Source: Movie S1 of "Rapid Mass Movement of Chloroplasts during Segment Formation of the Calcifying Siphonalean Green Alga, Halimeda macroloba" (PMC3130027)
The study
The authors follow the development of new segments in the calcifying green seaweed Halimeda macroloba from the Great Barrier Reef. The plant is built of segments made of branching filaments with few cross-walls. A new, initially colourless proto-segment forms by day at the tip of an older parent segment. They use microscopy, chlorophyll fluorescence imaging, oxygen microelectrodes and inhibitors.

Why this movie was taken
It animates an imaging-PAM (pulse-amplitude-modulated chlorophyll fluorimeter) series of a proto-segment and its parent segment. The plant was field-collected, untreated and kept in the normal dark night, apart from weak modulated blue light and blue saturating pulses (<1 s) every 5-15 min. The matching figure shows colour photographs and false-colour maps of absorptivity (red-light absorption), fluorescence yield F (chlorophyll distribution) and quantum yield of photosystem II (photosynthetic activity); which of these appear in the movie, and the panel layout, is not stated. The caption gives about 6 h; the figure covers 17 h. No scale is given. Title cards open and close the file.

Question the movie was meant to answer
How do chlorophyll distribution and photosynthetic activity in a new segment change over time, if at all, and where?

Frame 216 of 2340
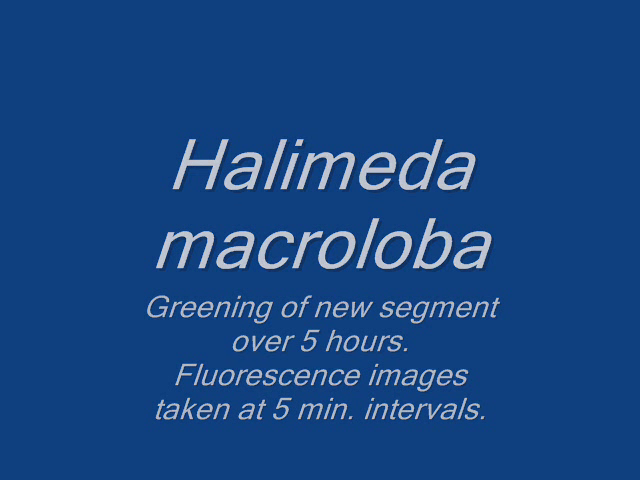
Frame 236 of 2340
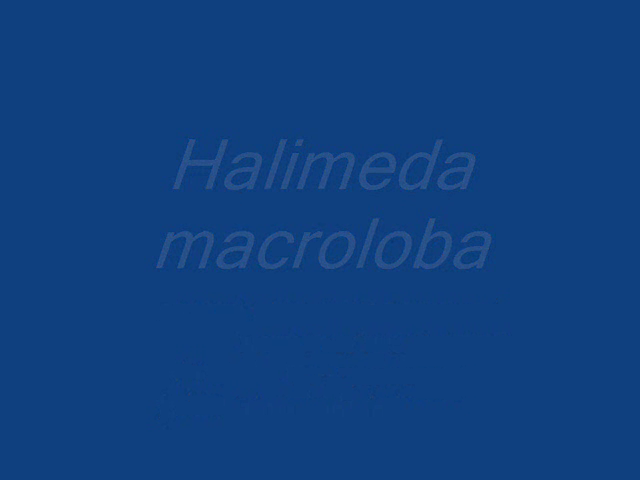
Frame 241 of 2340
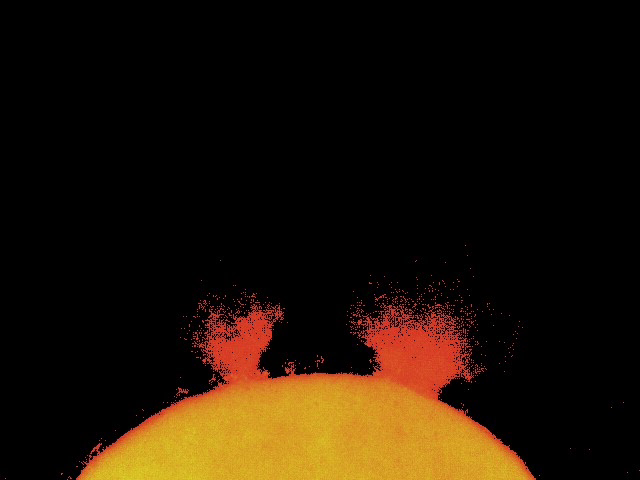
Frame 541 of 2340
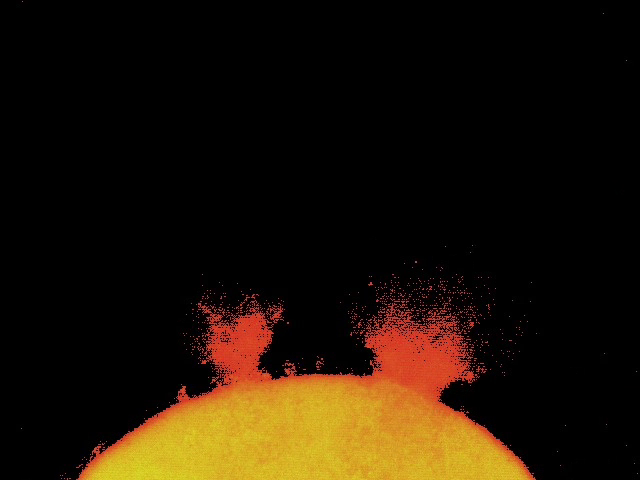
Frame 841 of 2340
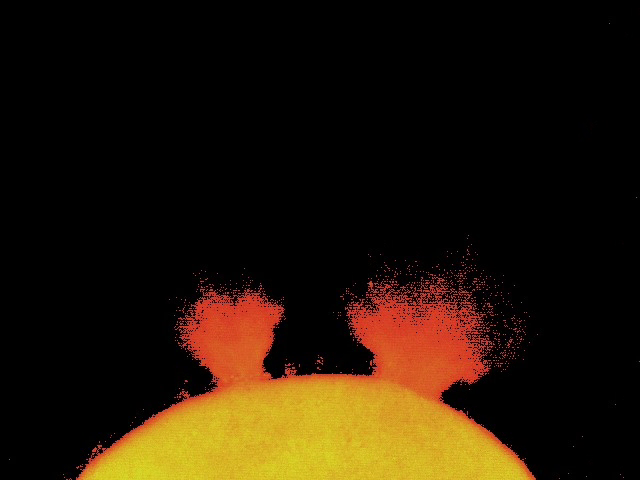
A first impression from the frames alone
Parent becomes mottled during the lag, then turns smooth within about two maps as greening begins. The parent is fairly even at first, grows coarse patches of higher and lower F through frames 462-657 with a dim shoulder under the larger outgrowth, then is much smoother and brighter by frames 722-787, just as the proto-segments leave their lag. A reorganisation in the donor immediately before the recipients fill could be chloroplasts clustering or mobilising before movement, or returning to the surface. A patchy change in quenching is a non-transport alternative. No note ties the loss of mottling to the start of greening.

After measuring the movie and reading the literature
Parent dims beneath new bud before it greens
In one filmed seaweed, the chlorophyll glow of the parent segment turned patchy and, under the larger of two new buds, dimmed for about half an hour; the dim patch recovered within 10-15 minutes as that bud began to green, while the patchiness took about 40-60 minutes to fade.

What cannot be tested comes first. There is one movie, one plant and two buds, with no parent lacking a bud, no unpulsed plant, and no absorptivity, Fm or quantum yield during the event. Whether chloroplasts moved is therefore untested.

A new Halimeda segment starts white and is filled overnight with chloroplasts from the parent. The first reader saw the parent become blotchy during the wait and smooth out as filling began. With 61 maps and hue as a stand-in for F, the blotchiness is real: patch contrast rises by about half, peaks at map 12, about 60 min, and fades. It occurs in 8 of 10 parent tiles, keeps its pattern between neighbouring maps, survives comparison at equal hue and appears in the paper's F(1 h) panel.

Two parts of the claim fail. The mottle does not clear within two maps; it fades over about 40-60 min. And in hue-matched areas it stays high until about map 16, after the larger bud has left its lag at maps 13-14. Most of the smoothing accompanies greening.

The faster event is the shoulder. Under the larger bud the junction loses about a fifth of its hue value by map 11, while most of the parent brightens, and regains it by map 14. Of 79 tiles, 18 dip; 16 of these are at or under the larger bud and 2 on the rim beneath the smaller. So the broad dip is found for one bud of two. The smaller bud greened with hardly any dip, so a dip on this scale is not required for greening.

Withdrawal of chloroplasts from the surface, then refilling, is my preferred cause of the dip, at about even odds. It fits the location and the known night withdrawal in mature segments. A photograph of a parent with a white bud is also paler and speckled near the junction, but its later pair differs in exposure. Against it, overall parent F rises. Slow relaxation of quenching, known in this order, explains the mottle at least as well. Low oxygen in the bud could alter yield, though it lasted all night.

The paper prints panels showing the event but does not mention it and plots no parent time course. My searches found no other report. This is a real, small, unreported observation whose cause is open. Absorptivity and Fm every 5 min in several plants, with and without buds and pulses, would decide it.

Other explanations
(1) Change in fluorescence yield without movement (slow relaxation of daytime quenching, or dark reduction of electron carriers): about 40% for the mottle, 30% for the dip. For: F rises parent-wide from the start; NPQ relaxes slowly in Bryopsidales (PMC13309506); bud interior 0-5% air saturation. Against: low oxygen lasted all night but the dip reverses in 10-15 min; state transitions reported lost in Bryopsidales (PMC12141491), which removes one dimming route only. (2) Response to the blue measuring light or pulses: about 15%; no unpulsed control; a lamp change alone would not dim one junction. (3) Growth or tilt shading the shoulder: about 5%; outline shifts about 1 px. (4) Compression, palette or noise: under 5%.

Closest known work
Nearest: PMC3130027 (source, opened): same recording; reports night transfer of chloroplasts from the parent and cites Drew's inward withdrawal in mature segments at night. Left as new: the parent's temporary mottle, the local dip and rebound under one bud, and their timing. Drew's papers were not read. PMC13309506 (opened at matching passages): slow NPQ in Bryopsidales and a caution that chloroplast movement can disturb fluorescence; no parent/bud maps in those passages. PMC12141491 (opened at one passage): state transitions lost in Bryopsidales; does not show Halimeda segments in that passage. PMC5945744 (opened at matching passages): layer-dependent quenching in Bryopsis; nothing on mottling. Ten searches found no report of the event, but they cover titles and abstracts of open papers only.

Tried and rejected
Integrated hue as an onset measure: rejected, dark-red hue wraps near 360; replaced by wrapped median hue and area. Palette effect: rejected by hue-matched bands. Keyframe or hold artefact: rejected. Drift: about 1 px. Mottle graded towards the buds: not found. Mottling gone before greening: not supported. Broad dip under the smaller bud: not found, only 2 rim tiles (close-up). Travelling front within the dip: not resolved, minima at maps 11-12.

